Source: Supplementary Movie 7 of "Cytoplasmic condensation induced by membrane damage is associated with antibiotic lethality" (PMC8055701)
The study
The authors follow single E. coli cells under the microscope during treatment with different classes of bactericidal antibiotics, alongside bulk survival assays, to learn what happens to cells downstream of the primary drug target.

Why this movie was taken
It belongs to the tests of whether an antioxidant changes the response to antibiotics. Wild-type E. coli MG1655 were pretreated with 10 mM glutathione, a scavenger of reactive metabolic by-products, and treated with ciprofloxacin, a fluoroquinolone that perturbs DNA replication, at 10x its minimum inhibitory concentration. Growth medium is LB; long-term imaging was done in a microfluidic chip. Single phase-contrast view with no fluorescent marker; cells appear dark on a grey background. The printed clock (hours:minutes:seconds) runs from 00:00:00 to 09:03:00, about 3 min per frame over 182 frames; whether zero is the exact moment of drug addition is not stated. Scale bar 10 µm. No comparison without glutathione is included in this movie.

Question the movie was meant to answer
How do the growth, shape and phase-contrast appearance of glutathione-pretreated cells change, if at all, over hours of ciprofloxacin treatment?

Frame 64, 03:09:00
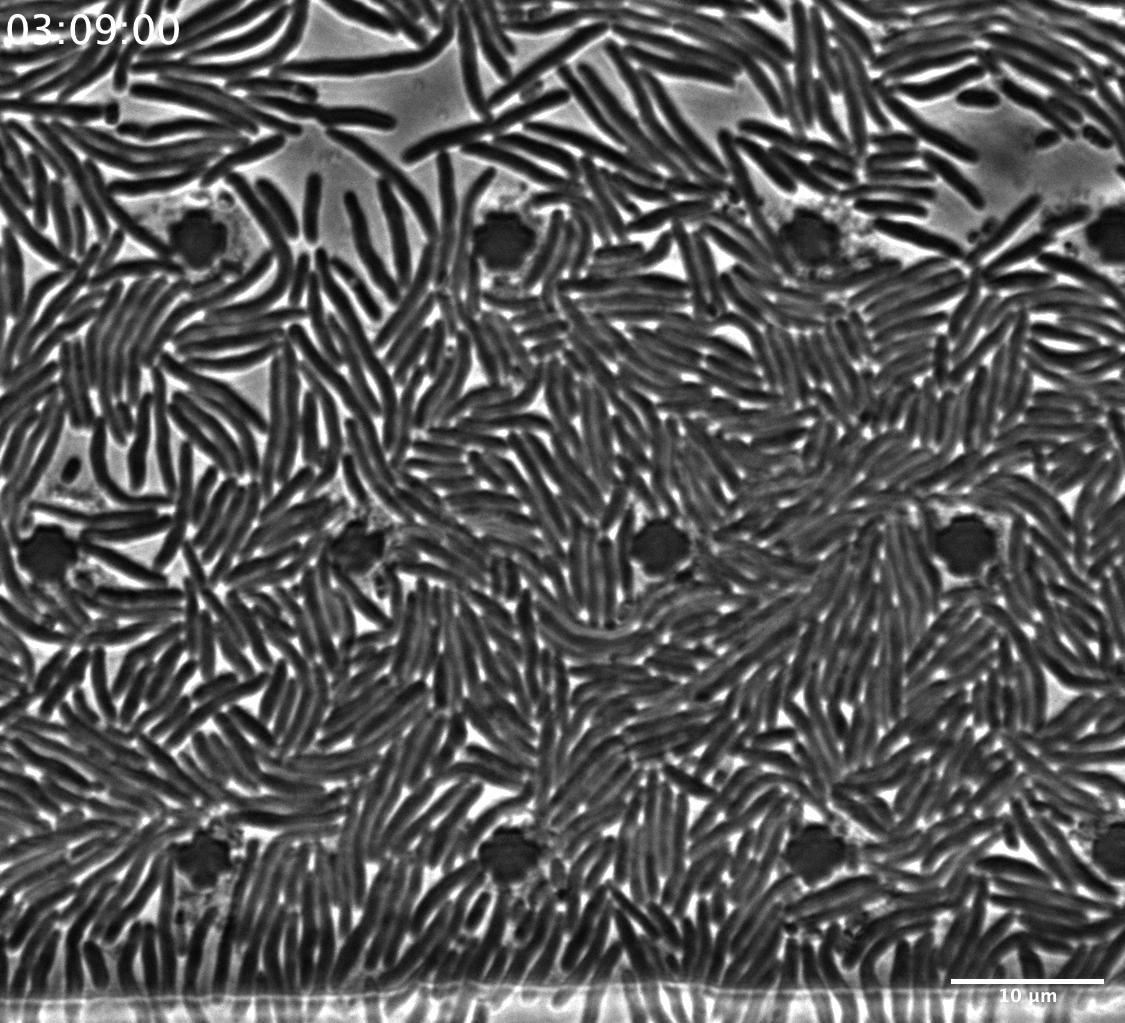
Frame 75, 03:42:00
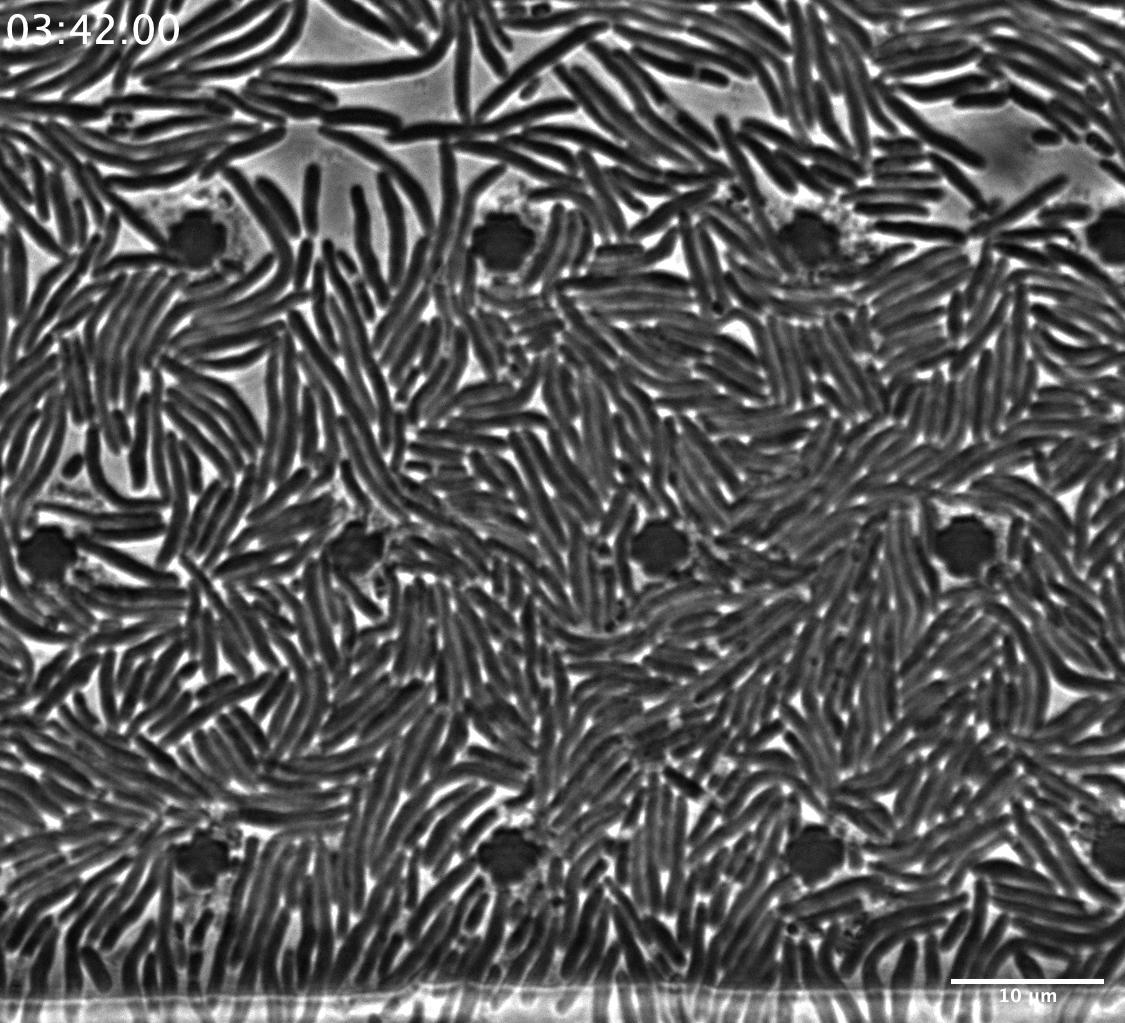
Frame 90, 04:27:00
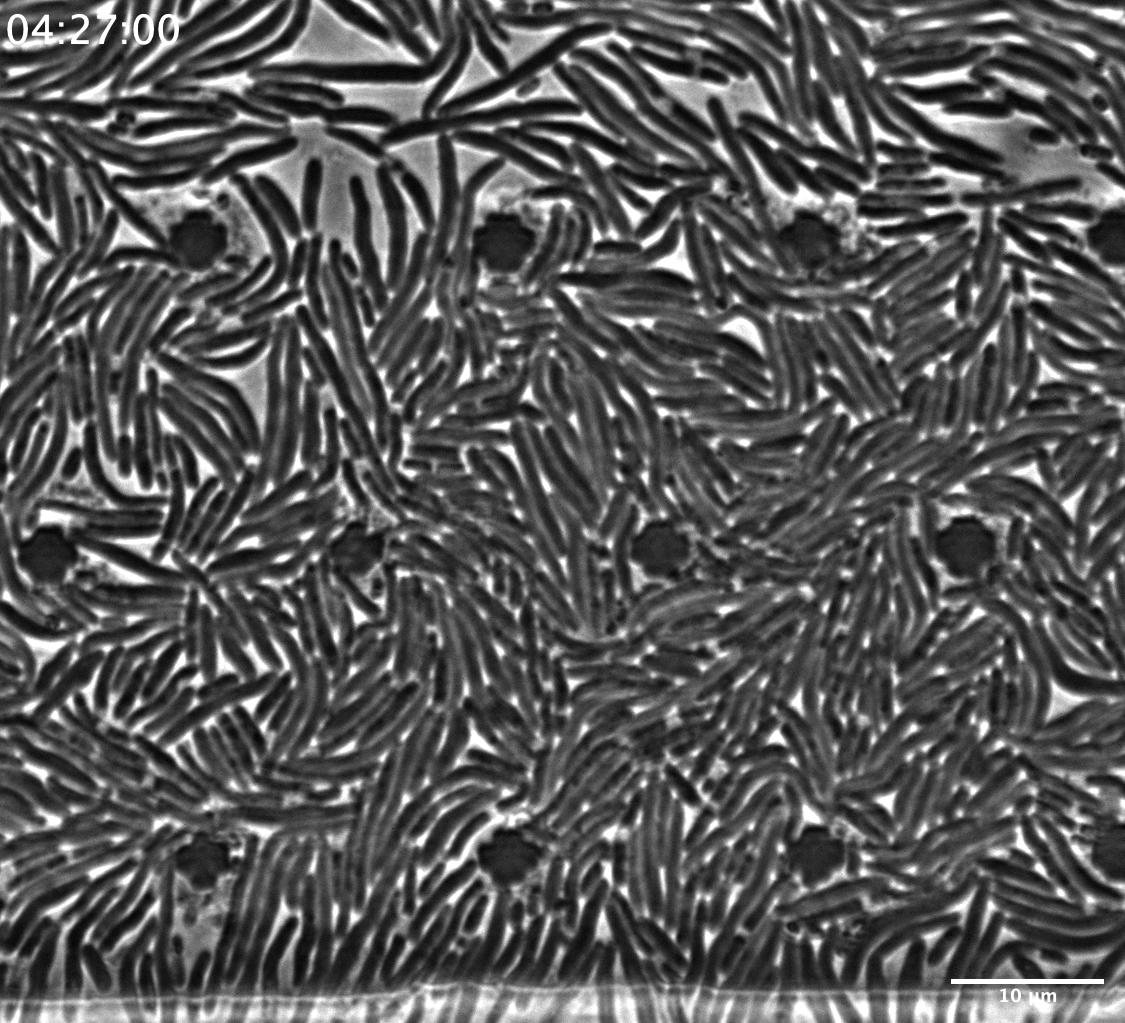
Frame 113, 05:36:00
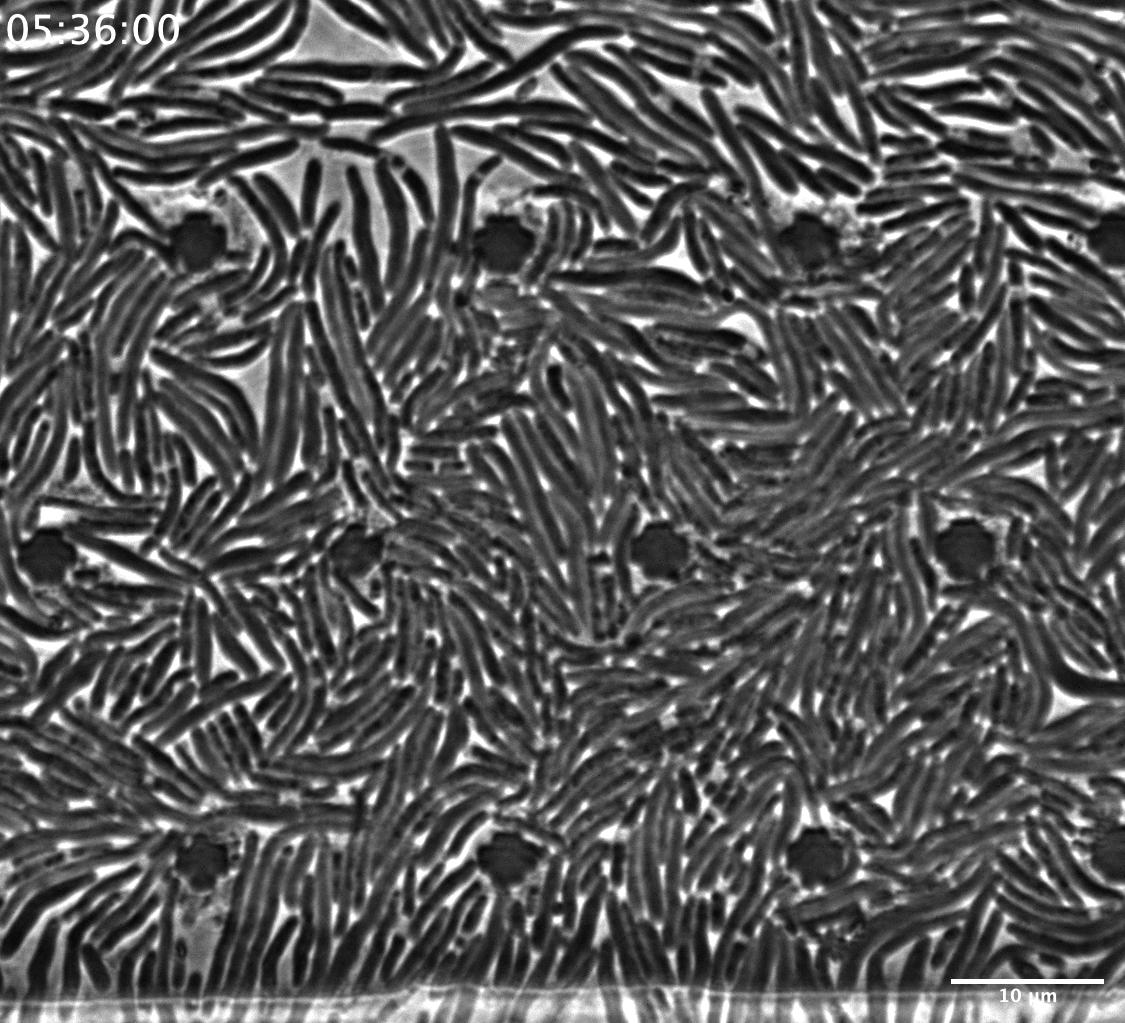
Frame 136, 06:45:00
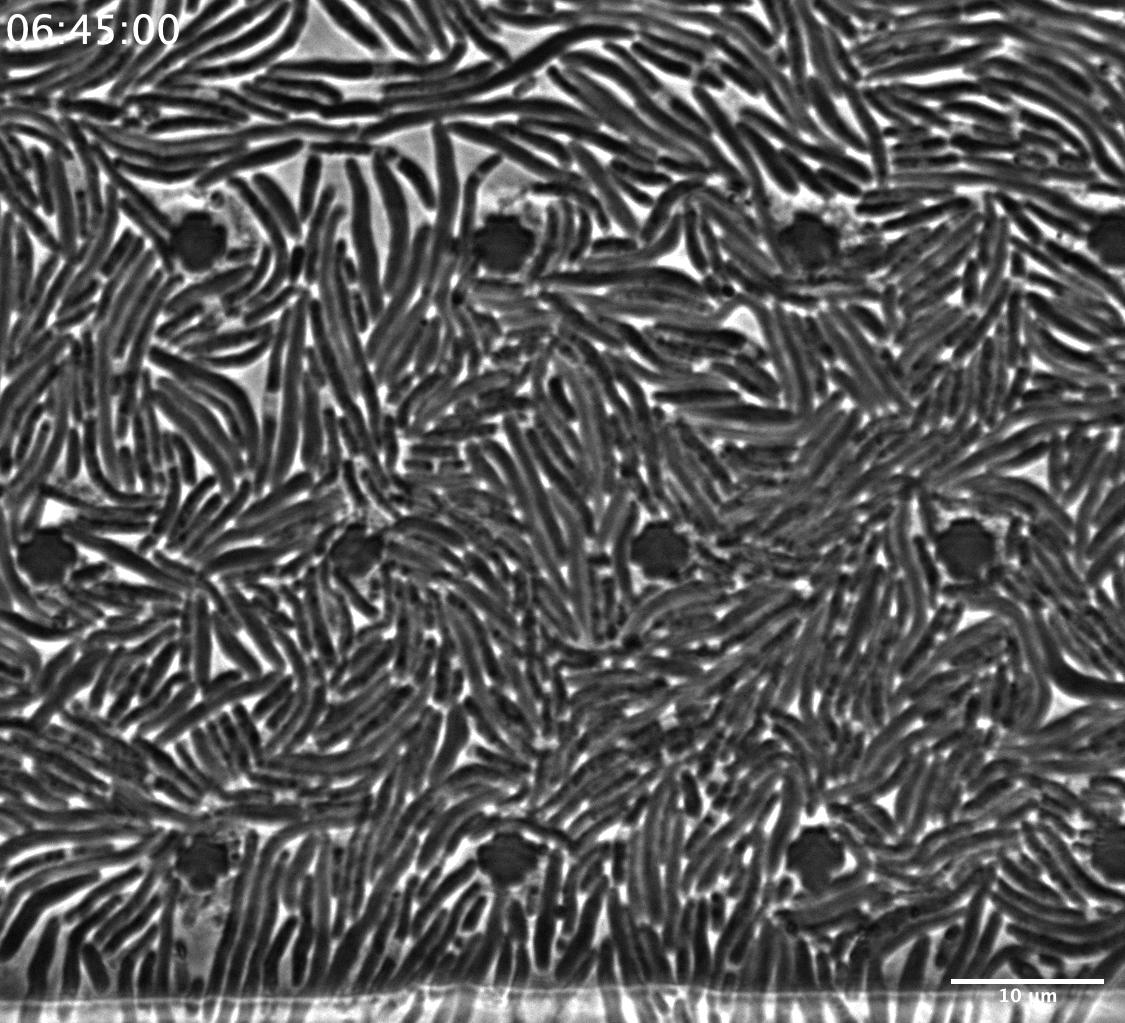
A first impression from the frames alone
Cytoplasm breaks into dark blocks within one 3-minute frame, cell by cell over about five hours, despite glutathione. Seen: filaments that are evenly dark in one frame show a lasting pale gap in the next (03:36-03:39, 04:12-04:15, 04:51-04:54, 06:00-06:03, 07:45-07:48), while the rod outline persists and neighbours stay uniform. Established: phase contrast reports dry-mass density, and septation is slower than this. Inference: each cell crosses a threshold, probably membrane failure with cytoplasmic contraction inside an intact wall, and 10 mM glutathione does not abolish it. The wide spread of onset times under shared exposure suggests a stochastic trigger or accumulated damage rather than a direct drug effect on all cells at once.

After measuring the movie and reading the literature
Antibiotic-treated bacteria suddenly break into dark blocks
In one movie of E. coli given glutathione and then ciprofloxacin, some filaments abruptly gain a lasting pale gap inside the rod, at different hours in different cells, which matches the residual cell-death phenotype that the source paper already describes and plots.

Two tests that the full claim needs could not be run: no marker in this movie shows membrane failure, and no movie gives a three-minute control without glutathione. The fraction of condensed cells was also not measured.

What is seen is narrower and holds. Glutathione-pretreated E. coli divide, then elongate under ciprofloxacin. From just before three hours some filaments that were evenly dark gain a pale gap between darker blocks, and it stays. At two well-exposed gaps brightness jumps in one three-minute interval and holds for at least 12 frames (48 to 121 at frame 122; 28 to 104 at frame 157). Focus and brightness of the image are flat and no frames repeat.

Moving cells produce most of the automatic signal: 649 forward steps against 562 time-reversed ones. I therefore scored 84 real and 60 reversed clips without labels. All 12 clips called clear were real, at 11 separate sites, 9 of which I had not seen before; of 12 called only possible, 2 were controls. Three of the first reader's five named events hold. The 4:51 event is a fading filament, and the 3:36 event could not be matched at its stated place. A step at frame 136 may include sliding.

The clear sites span 2:48 to 6:09, with one inspected case at 7:48. The excess of forward over reversed steps lies only between about three and four and a half hours (135 against 88) and vanishes later (80 against 80). Onset is thus unequal between cells, but an even spread over five hours is not supported.

Two of four other movies opened show such gaps, both with ciprofloxacin and no glutathione. The kanamycin plus glutathione movie and the short washout movie did not in the frames viewed, but they are shorter.

The source paper already explains this as cytoplasmic condensation. Its markers show the inner membrane pulled from the outer membrane, within about a minute, tens of minutes to hours after exposure, and growth of each cell stops there. For this treatment it reports suppression, not abolition: Fig. 6h plots roughly a tenth of cells condensed or lysed at six hours, against about eight tenths without glutathione.

The threshold or random trigger remains inference. Glutathione raises the MIC about threefold and is reported to raise drug efflux, and crowding varies across the field. Onset times in single cells with and without glutathione, at matched effective dose, would decide it. The observation is real and already in the paper.

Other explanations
1. Cells sliding apart or a reshuffle of blocks: accounts for most raw detections (649 against 562 reversed) and may contribute at frame 136; for the clear blind-scored sites about 0.07. 2. Focus or illumination change: flat metrics, below 0.02. 3. Partial lysis or loss of density along the cell: fits the frame-99 fading better than condensation; for the clear gaps about 0.03 because the flanks stay dark. 4. For unequal timing only: random accumulated damage; crowding or local shielding; lower effective dose from the roughly threefold higher MIC with glutathione or raised efflux. The movie cannot separate these.

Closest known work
PMC8055701 (source, opened): same phenotype, drug, abruptness, unequal onset and incomplete glutathione protection. What is left as new: only a per-cell onset distribution with glutathione, which I did not find in the parts read and did not measure here. PMC5811628 (opened, passages): glutathione counters ciprofloxacin in E. coli MG1655 through lower oxidative stress and higher efflux; no single-cell condensation in the passages read. PMC9927147 (abstract only, not opened): single-cell ciprofloxacin killing kinetics in stationary-phase cells.

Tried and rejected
Step detector alone: rejected, reversed controls nearly as common. Onset histogram as evidence of an even five-hour spread: rejected, excess only in frames 60-90. Blind random-cell sample for the condensed fraction: laid out but not scored, because too many marked cells could not be judged; no fraction is claimed, and the impression that condensed rods are a minority at 6 h and commoner in Movie 2 is by eye. Not run: spread between neighbours, effect of crowding, onset comparison with and without glutathione at matched interval (no such movie).

